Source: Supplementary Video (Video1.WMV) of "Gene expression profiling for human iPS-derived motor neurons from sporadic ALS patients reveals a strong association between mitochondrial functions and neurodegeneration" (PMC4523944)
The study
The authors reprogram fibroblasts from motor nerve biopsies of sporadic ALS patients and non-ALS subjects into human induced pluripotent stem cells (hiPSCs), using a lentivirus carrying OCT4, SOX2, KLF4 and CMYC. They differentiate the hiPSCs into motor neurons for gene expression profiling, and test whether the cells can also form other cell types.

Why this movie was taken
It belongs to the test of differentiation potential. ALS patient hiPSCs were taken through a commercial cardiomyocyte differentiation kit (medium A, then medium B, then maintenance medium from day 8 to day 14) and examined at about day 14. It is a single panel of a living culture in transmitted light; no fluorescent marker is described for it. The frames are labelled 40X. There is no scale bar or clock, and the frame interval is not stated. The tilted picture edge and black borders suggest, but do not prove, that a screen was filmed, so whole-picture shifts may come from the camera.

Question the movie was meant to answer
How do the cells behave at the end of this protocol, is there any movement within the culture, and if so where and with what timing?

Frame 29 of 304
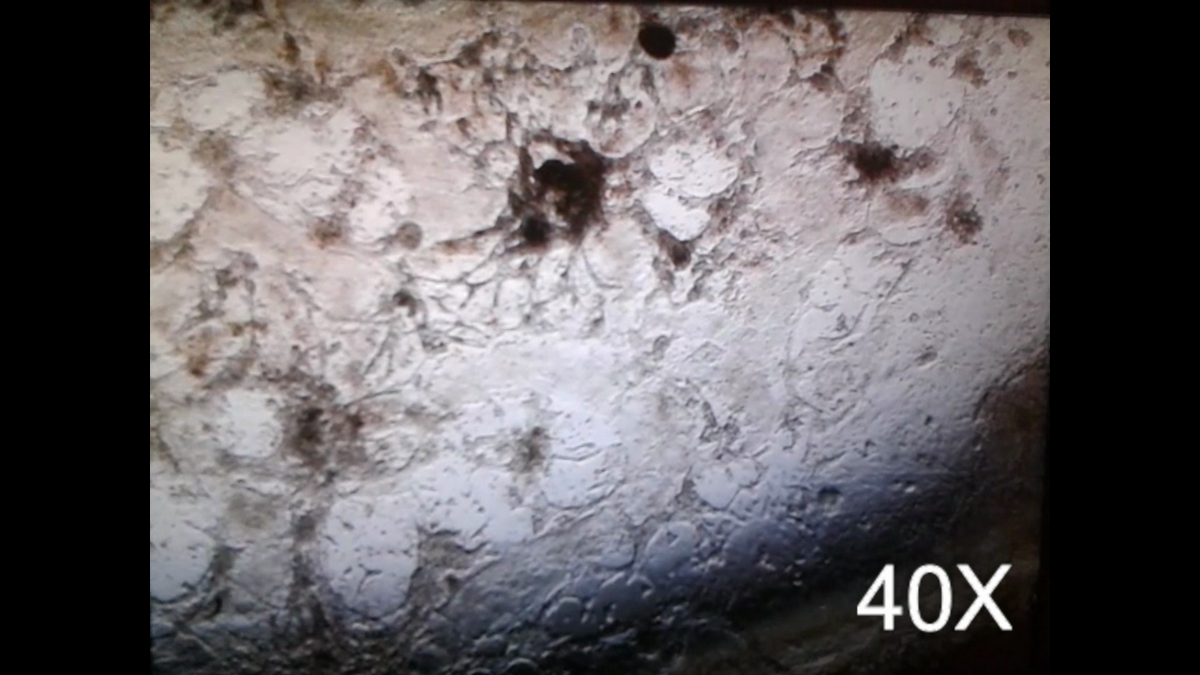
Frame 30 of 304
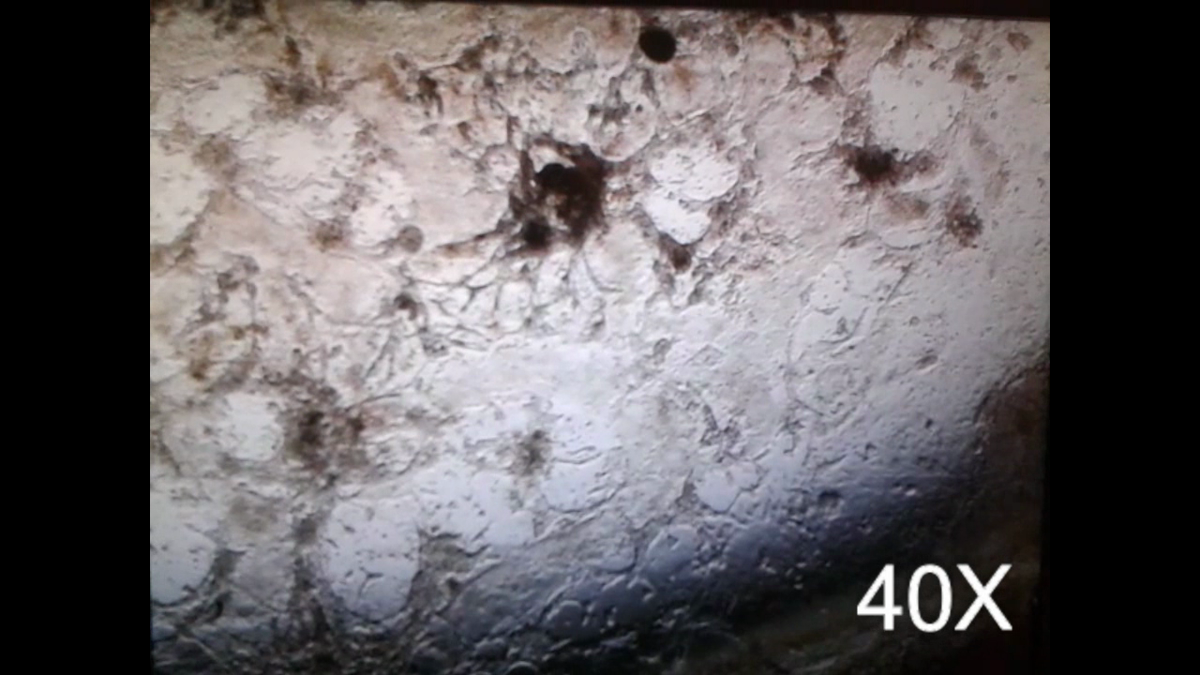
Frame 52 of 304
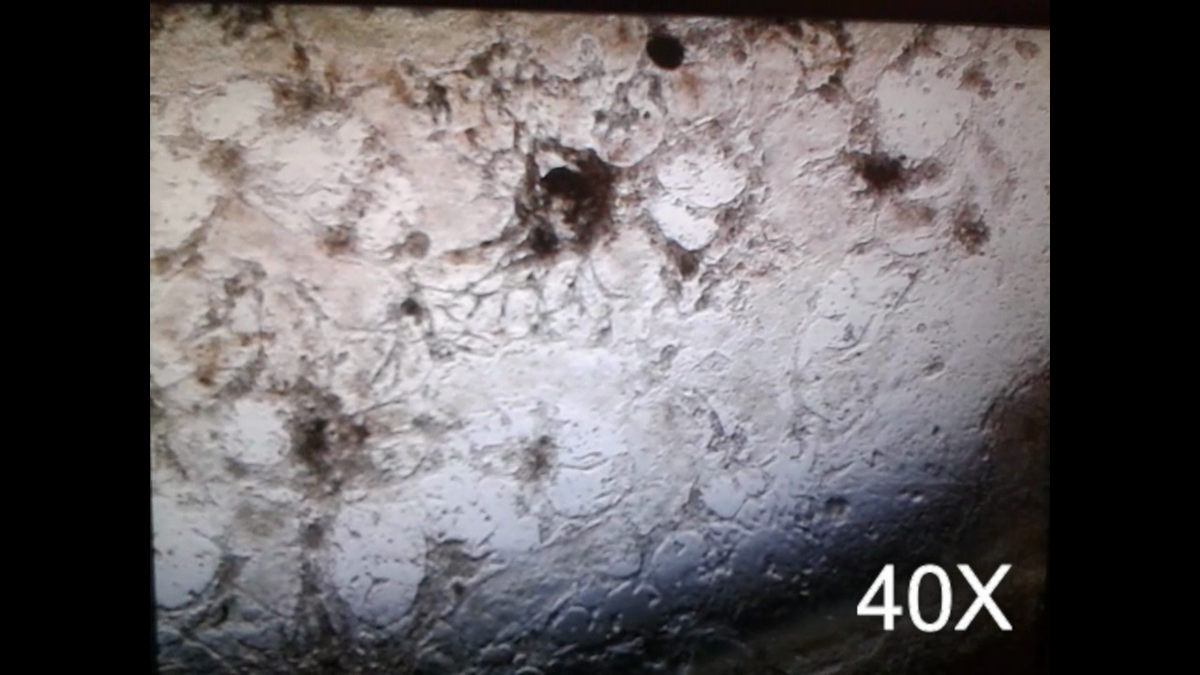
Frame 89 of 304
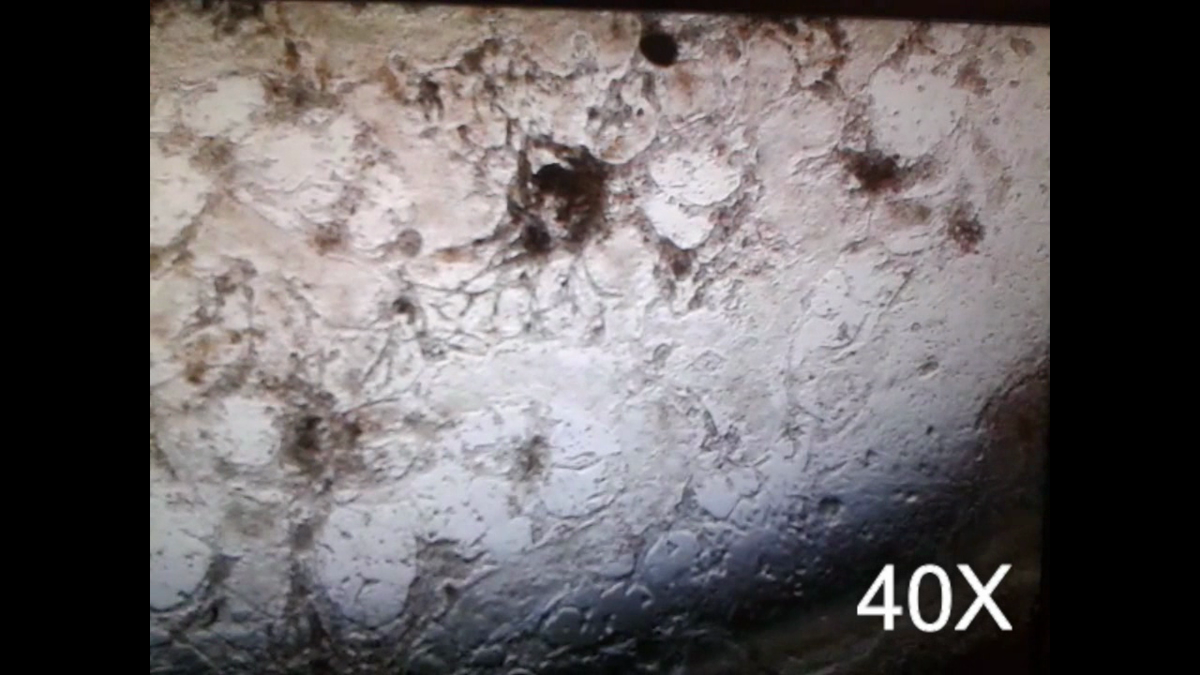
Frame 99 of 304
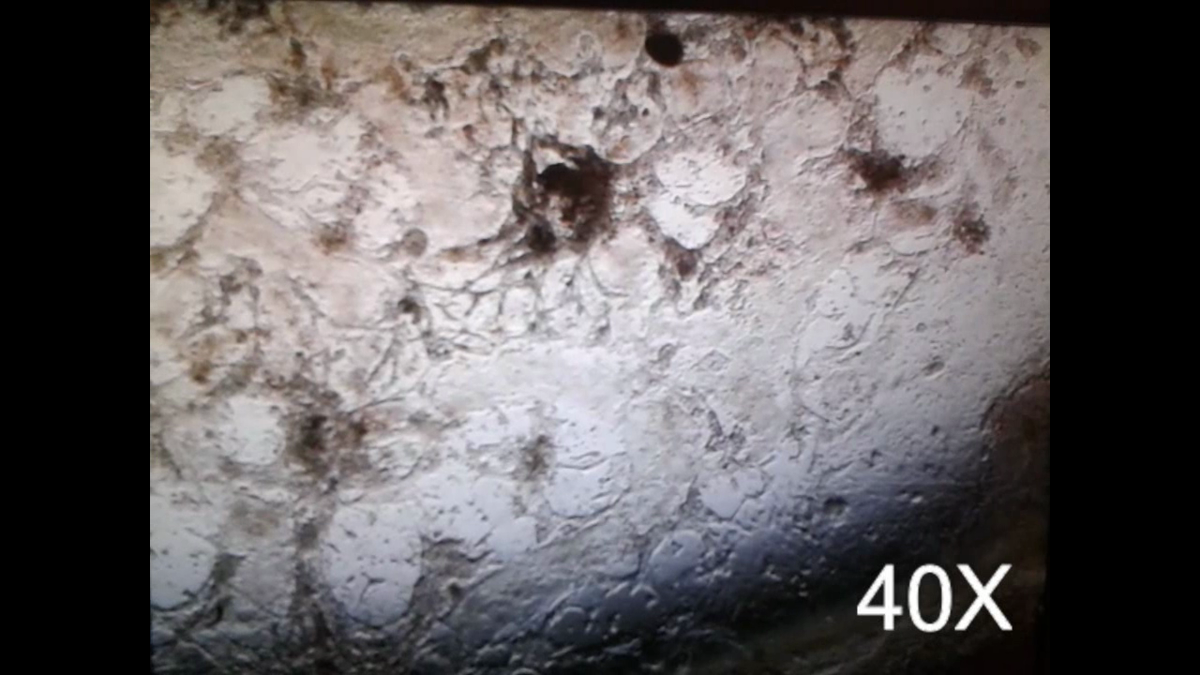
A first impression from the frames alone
Beat timing does not follow the visible strands: the largest clump fires with a remote clump, while its strand-linked node fires with the lower clump. Seen in frames: in all four beats the remote dark clump starts within a few frames of the largest clump, although bare spaces lie between them. The far node is nearer to the largest clump and tied to it by strands that are visibly pulled, yet its first pulse comes with or just after the lower clump, and it stays uncompacted while the largest clump contracts in beats 1 and 4. Established knowledge: gap junctions carry excitation, while matrix and non-excitable cells can carry force alone. Inference: the strands may act as tendons that pass force but little excitation, and the inconspicuous thin sheet may carry the electrical link between the largest and remote clumps. Mechanical pull alone then seems a poor trigger for the node. Only four beats are available, so chance phase agreement is not excluded.

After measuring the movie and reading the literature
Two beating groups of heart cells, unevenly timed
In one dish of heart cells made from an ALS patient's stem cells, two distant clumps started together in 4 of 4 beats while a small node started with a third, lower clump in 4 of 4 beats, but visible strands run from the node to both sides and almost no pull reached it, so the movie does not show that strands carry force without excitation.

No voltage, calcium, staining of this field or second movie exists, so whether the lags are electrical is untested. What can be measured is movement, in one field over four beats.

The culture does not beat as one unit. After camera motion was removed, the largest clump started near frames 16, 118, 192 and 256. The remote clump started 0-3 frames later in 4 of 4 beats. The lower clump started about 16, 0, 5 and 17 frames after the largest. The node's first contraction came with the lower clump in 4 of 4 beats, within about a frame by displacement. The first reader's timing is right.

The argument built on it is not. Visible strands join the node to the lower clump as well as to the largest one, so its timing does follow a strand, only another one. The pull is not shown to reach it: displacement falls from 1.2-1.75 px at x=440 to 0.15-0.38 px at x=420, while the same patches register 1.2-1.5 px when the lower side fires. At the node 0.16-0.19 px remains against 0.01-0.07 px at rest, so a slight pull cannot be ruled out. The space between largest and remote clumps is partly beat-moving sheet, but motion drops to control level at x 780-820, so neither a bare gap nor a continuous link is shown. The remote clump shortens and relaxes on its own schedule, so it is active.

The node contracts twice per beat. Its second contraction matches a re-beat of the strand-side part of the largest clump in 2 of 4 beats, the lower clump staying flat. The other two have no match, and chance would give two such matches in 2-9% of cases. This is suggestive at most. Multiphasic contraction on rigid surfaces is a known alternative (PMC9299844).

Two territories by timing is well supported. Weak coupling is my preferred account over independent pacemakers, but not firmly: the lower clump keeps steadier intervals than the largest, as independence would give. A probable cut between frames 99 and 100 spoils the first interval but not lags within beats.

The source paper reports only spontaneously contracting syncytia; Figure S3 shows fixed-cell markers and Figure 3 a different test. Loss and recovery of synchrony across fibroblast links (PMC3123623), and delay, block and double depolarisation across a fibroblast bridge (PMC5929561), are published. This is one more, unreported, instance. Whole-field calcium imaging over many beats, with separate cuts of the strands and the sheet, would decide.

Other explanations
1. Strands as tendons passing force but little excitation, sheet as the electrical route (first reader). For: node silent in 2/2 beats where the upper territory leads by about 16 frames; the sheet moves with the beat. Against: pull fades to noise or near noise before the node, so "pull is a poor trigger" was not tested; strands also reach the lower clump; sheet motion dips to control level at x 780-820. Not excluded, because conduction was not measured. About 10%.
2. Two independent pacemaker territories, matches by chance. For: lags 0-17 frames, 2/4 second pulses unmatched. Against: beat 2 coincidence and the two matches. About 30%. Largest-remote agreement by chance: about 6e-5, or 7e-4 with one offset free, assuming random phases; similar rates with slow drift make it more likely, and only three beats follow the cut.
3. Passive dragging of the remote clump. Against: separate relaxation and local area loss. Under 5%.
4. Camera or video artefact. Against: region-specific timing after registration, flat controls. Under 2% for the lags.
5. Node double pulse as multiphasic mechanics on rigid plastic without a second excitation (PMC9299844). Fits the two unmatched pulses; cannot be separated.

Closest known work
Nearest: PMC3123623 (opened, passages): cardiomyocytes joined by fibroblasts synchronise, lose synchrony and recover. Same: variable synchrony between linked groups. Differs: on-chip, defined cells, electrical recording; here link and cell types are unknown.
PMC5929561 (opened, passages): cardiomyocyte spheroids with a fibroblast spheroid between; delay about 102 ms, block in 9/35, double depolarisation in the bridge, one in step with each side. Same: a middle element with two events. Differs: voltage mapping; our node contracts, and only 2 of 4 second events match the other side.
PMC9299844 (opened, passages): multiphasic contraction of hiPSC cardiomyocytes on rigid surfaces with identical action potentials; may explain the double pulses.
Left as new: only this instance in an ALS-patient culture. PMC8178324, PMC8313529 and PMC12900431: abstracts seen in search, not opened.

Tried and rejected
First global fit on raw patch tracks failed at bottom and right, replaced by direct registration. First phase-correlation script crashed. Traces at (360,330) and (960,225) followed the frame-99 jump and were dropped. Crossings listed for node, lower and left in "b1 up" and "b4 up" have 0.11-0.17 px amplitude and are not onsets. Node strain at radius 45 mixes in the strand. A slow area change near (520,450), frames 70-112, was not pursued. My earlier wording that the node match argues against tendon-like strands was too strong after the chance test and is withdrawn to "suggestive". Searches found no report of this exact pattern; a limited search.

